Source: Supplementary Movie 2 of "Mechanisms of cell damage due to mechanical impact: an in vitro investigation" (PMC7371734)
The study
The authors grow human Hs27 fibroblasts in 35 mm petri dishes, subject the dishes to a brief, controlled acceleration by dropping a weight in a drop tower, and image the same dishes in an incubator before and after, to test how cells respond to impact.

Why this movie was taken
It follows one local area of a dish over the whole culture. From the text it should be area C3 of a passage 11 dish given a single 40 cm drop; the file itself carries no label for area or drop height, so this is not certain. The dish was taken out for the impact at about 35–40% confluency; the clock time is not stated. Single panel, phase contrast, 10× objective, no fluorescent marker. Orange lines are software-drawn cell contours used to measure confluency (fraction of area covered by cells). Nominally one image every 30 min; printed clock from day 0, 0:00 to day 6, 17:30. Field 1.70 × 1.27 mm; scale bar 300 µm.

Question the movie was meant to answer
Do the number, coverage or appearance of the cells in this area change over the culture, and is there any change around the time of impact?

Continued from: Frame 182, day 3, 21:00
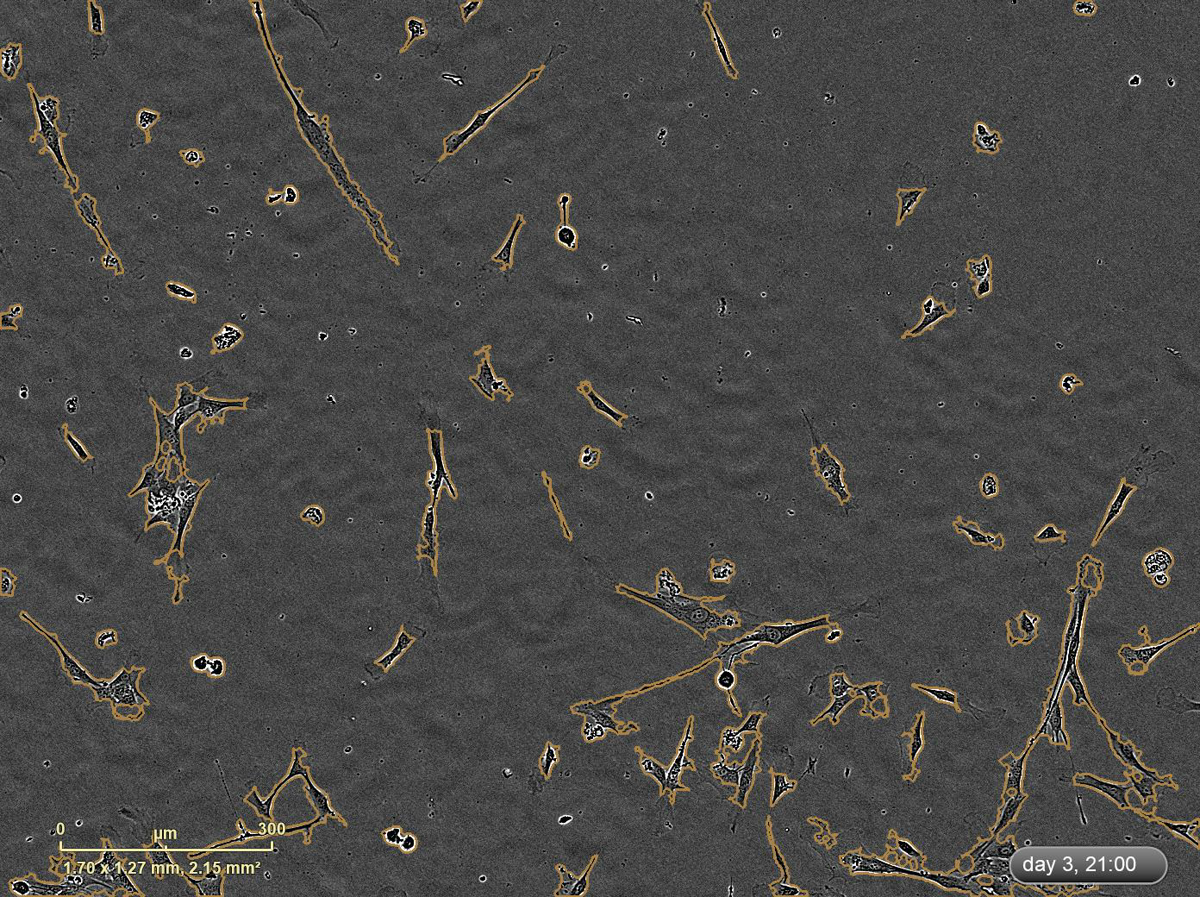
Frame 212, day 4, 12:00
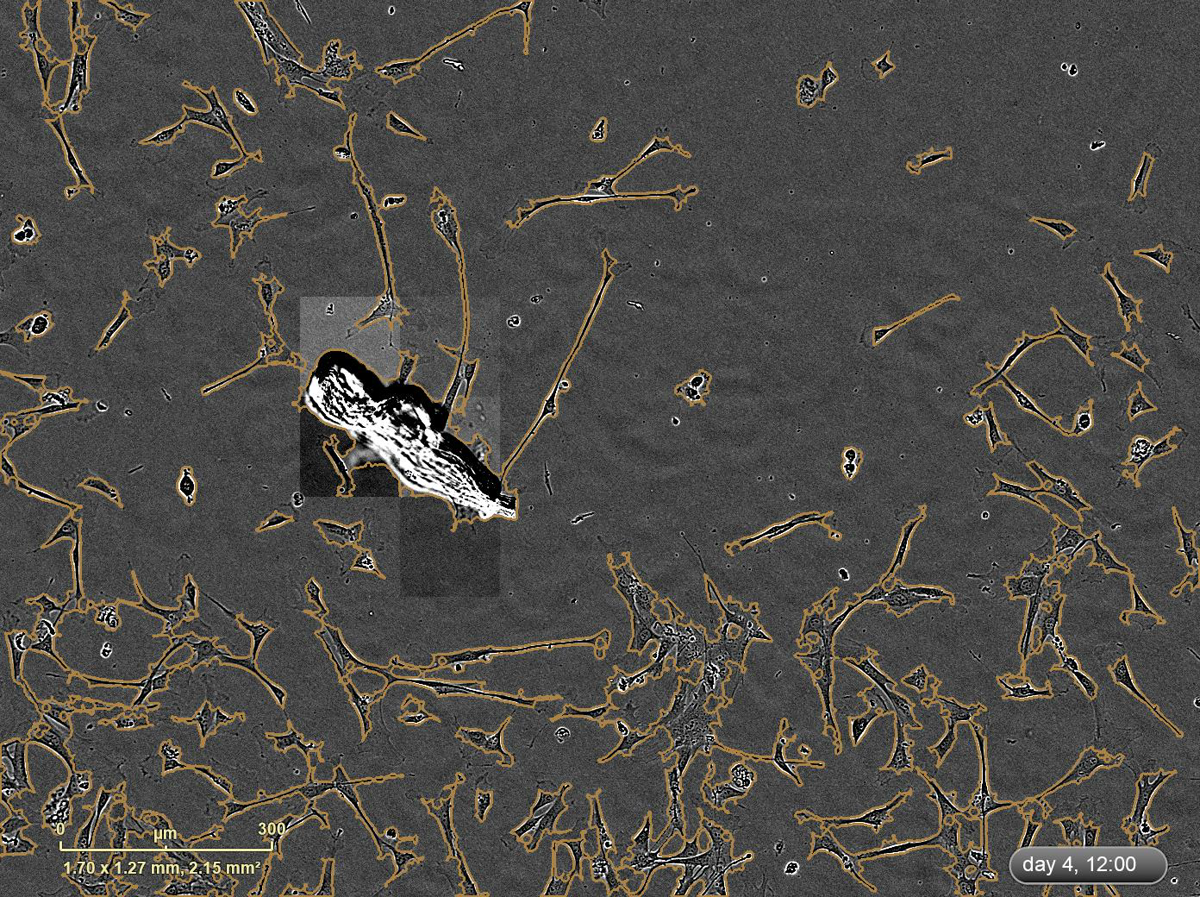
The fibroblasts are now clearly repopulating the plastic, in number rather than by broadening. Attached cells at least double by eye in 15 hours, and coverage climbs throughout, though still below the pre-loss level. Human fibroblasts usually need about a day to divide, so division alone probably cannot explain this gain. Cells are densest toward the lower edge and sparse at upper right, which favours crawling in from surviving patches outside, with some division and reattachment.

Contacts are again provisional. A star-shaped cluster below centre at day 4, 2:00 opens into branching strands by 4:30, and a chain near the centre at 7:00 breaks up by 9:30. By 12:00 a broader network links the lower third. Spread cells around the left clump have also dispersed, so it was no lasting colony.

The large mass, V-shaped at 23:30 and compact at 2:00 and 12:00, comes and goes over intact cells. It may be a detached, contracted cell sheet, or several fragments, and it inflates coverage.

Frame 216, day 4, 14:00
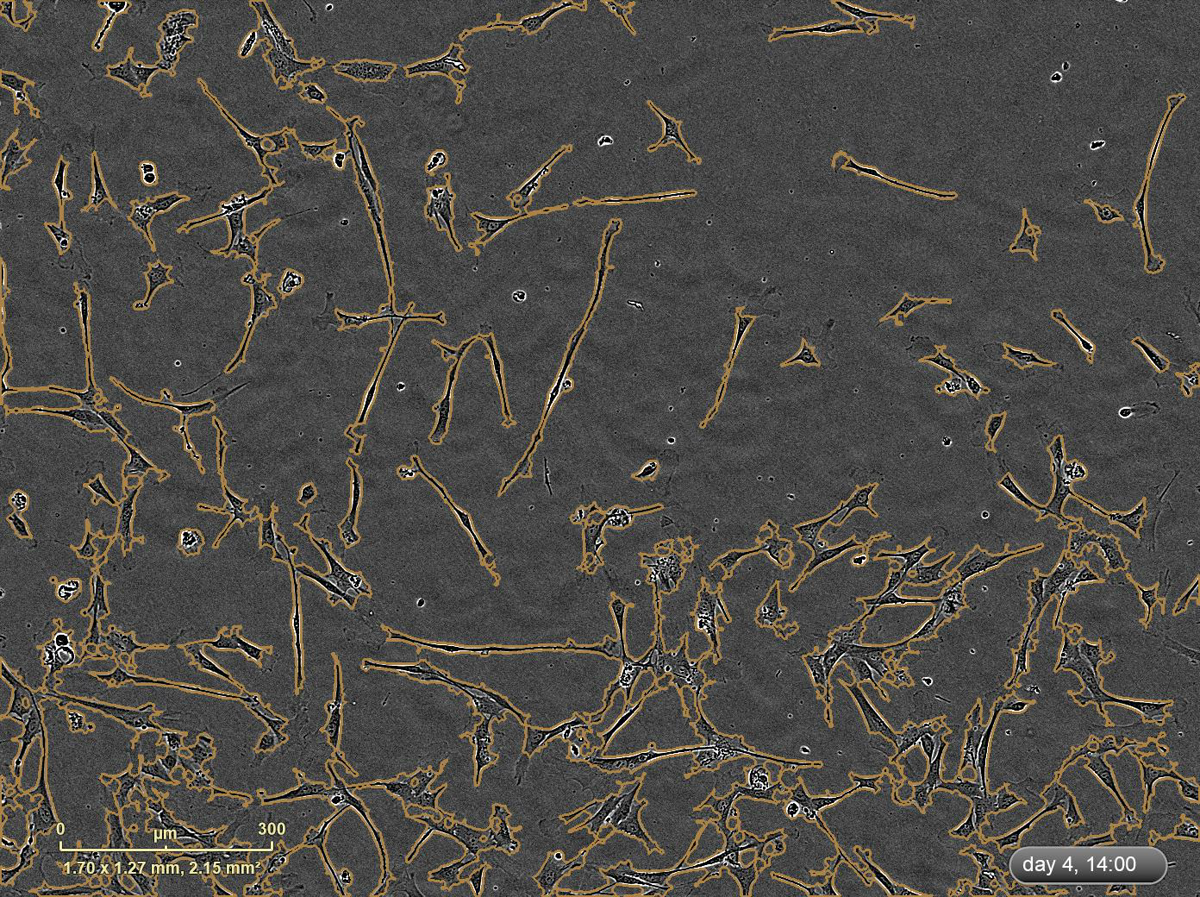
The fibroblasts keep repopulating by dividing as well as crawling; two hours is too short for much net gain. Left of centre, an isolated, bright-rimmed oval cell becomes a two-lobed body by 12:30, and flattened, linked cells occupy its place by 13:00. Near the middle, a compact bright body likewise gives way to spread cells by 12:30, then apparently to a spindle about 170 µm long by 14:00. This fits cytokinesis followed by integrin-based respreading, and strengthens the mitotic reading of earlier rounded pairs, although reattachment of loose cells remains possible.

Contacts stay provisional: the dense cluster below centre loosens into strands, and the long horizontal pair above centre comes apart. Cells along the crowded lower edge edge upward, probably protruding toward free plastic, but the upper right is still sparse. Some single spindles keep extreme lengths, one about 400 µm, so contractile tails release slowly. The large mass is gone by 12:30, leaving attached cells beneath.

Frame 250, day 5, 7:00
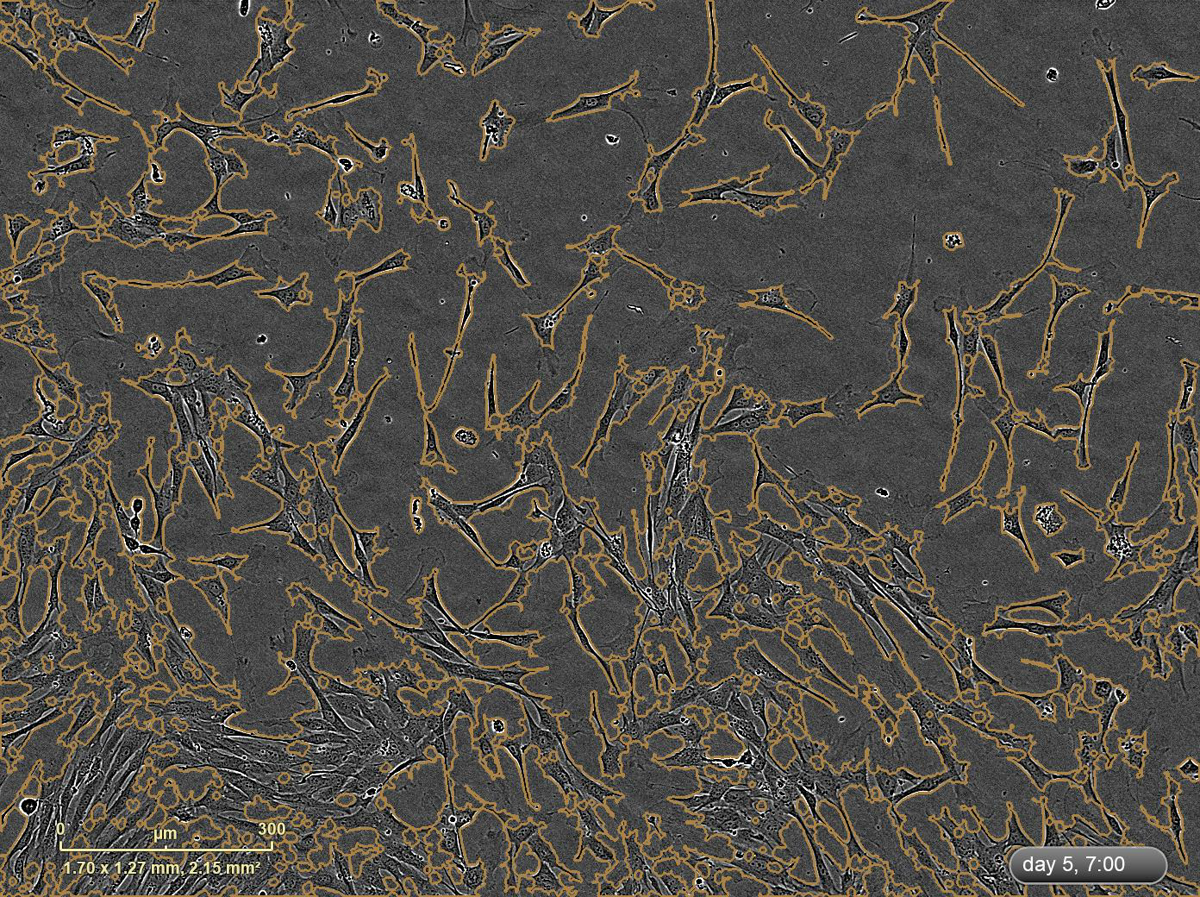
The fibroblasts are closing in on the bare plastic as a broad, loose front, and behind it they are beginning to pack into an aligned sheet. The dense zone's ragged edge advances roughly 300 µm up from the lower margin in 17 hours, a pace that ordinary fibroblast crawling, helped by infilling behind the edge, can supply. Cells also become more numerous at the top and upper left, so the repopulation has more than one source. Bright-rimmed pairs, such as one near the right edge at 22:30, fit continuing division, but some could be loose.

At lower left, crowded cells at 19:30 have become a parallel bundle by day 5, 4:00, and it persists at 7:00. Contact guidance and steric packing probably align these slender cells, with cadherin contacts perhaps stabilising them. At the sparse front, contacts still break and re-form within hours, so crowding probably slows the exchange of neighbours. Coverage is about a third of the area, little more than half the pre-loss level, but it is rising steadily, suggesting that the surviving population retains motility and probably proliferative capacity.

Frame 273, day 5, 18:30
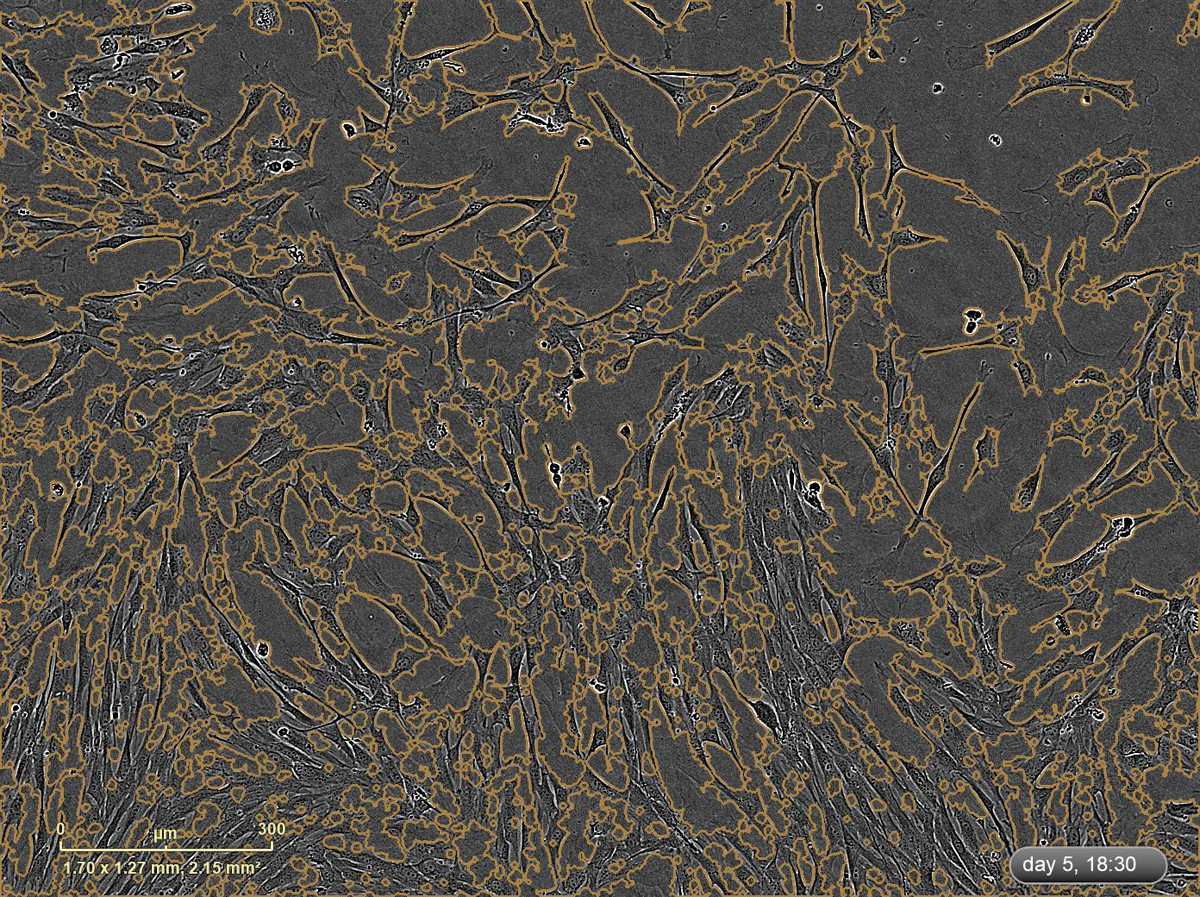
The repopulating fibroblasts are merging into a near-continuous network across the left and lower parts of the area, and coverage, now about half, is close to its pre-loss level without quite reaching it. The gain is gradual. Cells accumulate at the upper left as well as behind the lower front, and by 14:30–16:30 the two populations meet around bare gaps, while the upper right stays sparse. Rounded, bright-rimmed pairs, such as one in the upper left at 18:30, fit continuing mitosis, though some dark, compact bodies may be dying. Crawling in probably adds more.

Crowding is organising the cells into local domains: mostly sideways at the upper left, nearly vertical at lower left, and a new parallel bundle right of centre by 18:30. Contact guidance and steric packing probably align neighbours without a shared direction across the field. The lower-left bundle has also steepened, and the sideways band beside it has dissolved, so density slows exchange but does not lock cells in place.

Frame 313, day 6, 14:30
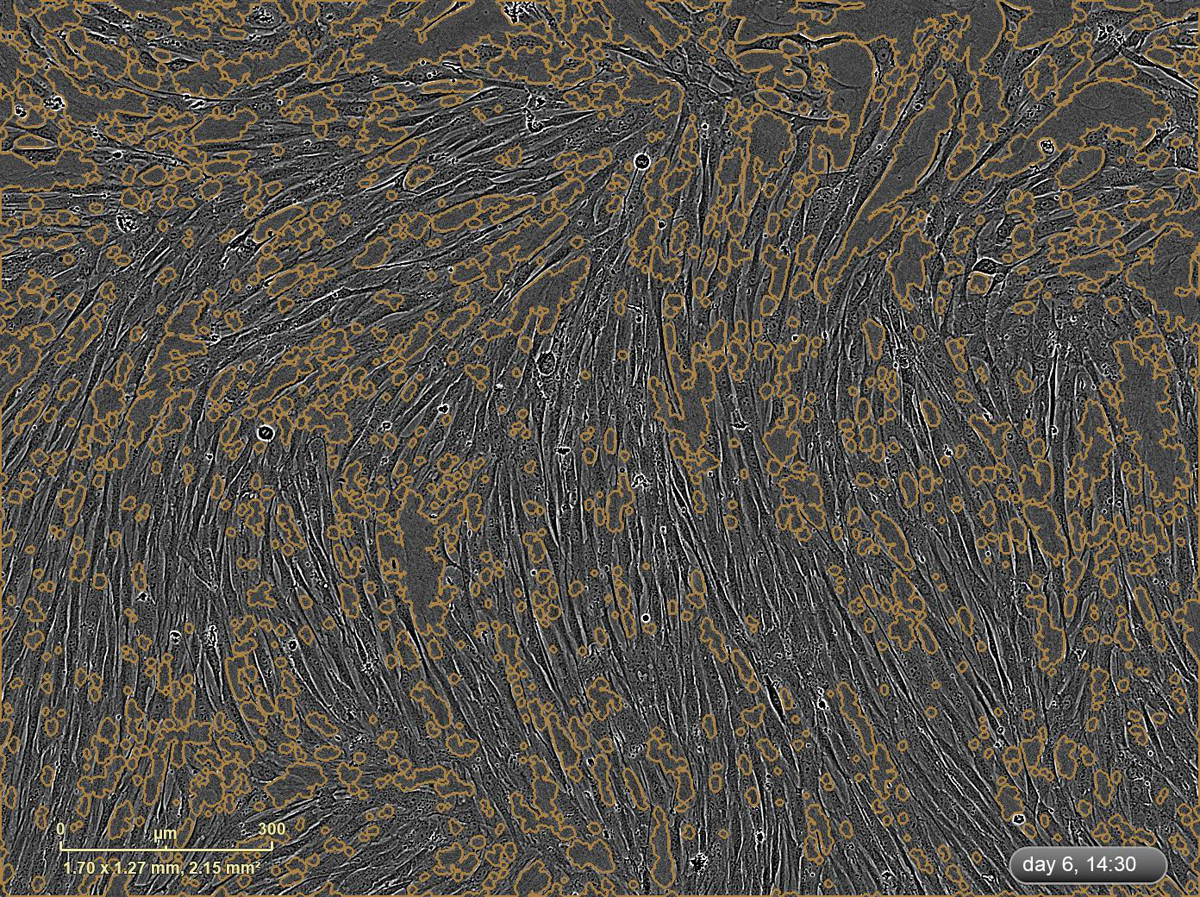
The repopulating fibroblasts have closed most of the remaining bare plastic and become a near-confluent, aligned sheet, with coverage by eye far above the pre-loss level. The dense zone keeps pushing upward, and the upper-right gap, still open at day 6, 4:30, shrinks to patches by 11:00 as cells converge from below and from the right. Small uncontoured islands remain, though some may hold thin, flat cells.

Crowded cells have become slender and parallel, and the local domains merge into streams: nearly vertical through the centre, bending sideways at the upper left. This fits nematic ordering, in which motile, elongated cells align by steric contact and probably by following shared matrix. Mismatched patches persist at lower left and near the right edge, where streams meet at an angle.

Isolated rounded cells within the sheet fit continuing mitosis, though some may be dying, so contact inhibition has probably not stopped growth. The early loss therefore left no lasting block to recovery here, although immigrants may account for much of it.

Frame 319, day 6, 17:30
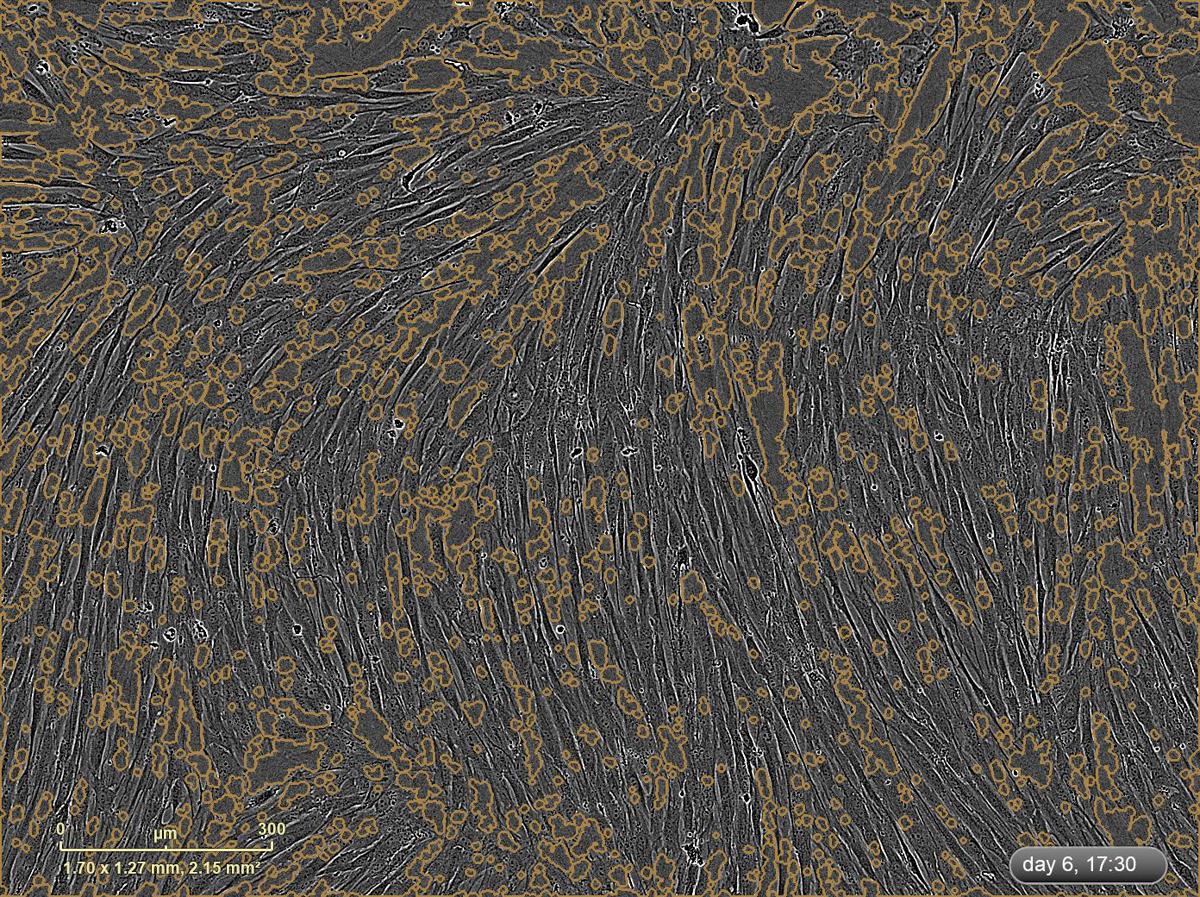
The near-confluent fibroblast sheet is still adding cells, but its large-scale order is now almost fixed. The vertical central streams, the sideways bend at upper left and the mismatched patch at lower left all persist over three hours, while upper-right gaps narrow slightly and stay incomplete. In other fibroblast monolayers, rising density slows rearrangement and leaves orientation defects between domains, which probably applies here.

Turnover continues within that pattern. A rounded cell in the upper-left stream at 15:30 is irregular by 16:00, with only spread or slender cells there by 16:30. A central round cell at 16:30 becomes irregular at 17:00 and narrow by 17:30. Both fit mitosis followed by respreading along neighbours, though blebbing death could explain some irregular bodies.

The movie ends with high coverage and normal spindle shapes, so the abrupt loss had no visible lasting effect on the repopulated area. Without lineage tracking, it cannot separate survivors' descendants from immigrants.

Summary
Fibroblasts couple integrin adhesion, actin protrusion and actomyosin contraction to spread, crawl and divide, and crowding then aligns them. Here rounded cells and discs (day 0, 0:00) became mostly spindle or branched by 6:30. From about day 1, 2:30, coverage rose mainly through more cells, reaching roughly 40% by day 2, 4:30 and about 60% by day 2, 19:00. By the next image, at 20:30, nearly all attached cells were gone, with no preceding wave of rounding. Some of the remaining granular discs appeared to respread into spindles by day 3, 0:30. Attached cells had roughly doubled by day 3, 21:00, and a loose front then moved up from the lower edge, with further cells gathering at the upper left. Coverage was close to its earlier level by day 5, 18:30 and regained it around 22:30. By day 6, 17:30 slender cells formed a near-confluent, aligned sheet. Immigration, division and reattachment probably all contributed, but their shares are unknown.

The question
Largely yes for change, not for cause. Number, coverage and appearance all change: the cells spread and multiply, are abruptly lost, then recover beyond the earlier coverage (day 0, 0:00; day 2, 4:30; day 3, 21:00; day 5, 7:00; day 6, 17:30). The one abrupt change falls in an imaging break, day 2, 19:00 to 20:30, during which the dish was moved: fixed marks on the plastic come back turned by about 5°. The same marks show it is the same patch, so the loss is real. This fits the impact, and recovery shows no lasting block to growth in this area. The movie does not show the drop, and local coverage just before the loss was well above the stated 35–40%. A field shift at 18:00 and a break at 12:30–14:00 caused no loss, but rougher handling remains possible. One area without an undropped, equally handled dish cannot establish cause or represent the whole dish.

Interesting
First, large floating masses (day 3, 0:30, 5:30, 7:30, 13:00 and 23:30; day 4, 2:00 and 12:00) may be detached sheets, implying that cell–plastic adhesion failed before cell–cell or matrix cohesion. Confidence is low, as they could be debris. Collecting them for viability, cadherin and fibronectin staining would test this.

Second, repopulation advanced mainly from the lower edge, about 300 µm in 17 hours to day 5, 7:00. This suggests a surviving patch outside that seeds the bare area. Confidence is moderate. Whole-dish imaging with nuclear tracking, with and without a division blocker, would separate migration from proliferation.

Third, crowded cells formed curved streams that meet at mismatched patches, largely fixed by day 6, 17:30. I am confident of the alignment, less so that steric packing drives it; matrix left by detached cells could also guide it. Orientation maps and fibronectin staining, compared with an uninjured culture at equal density, would test this.

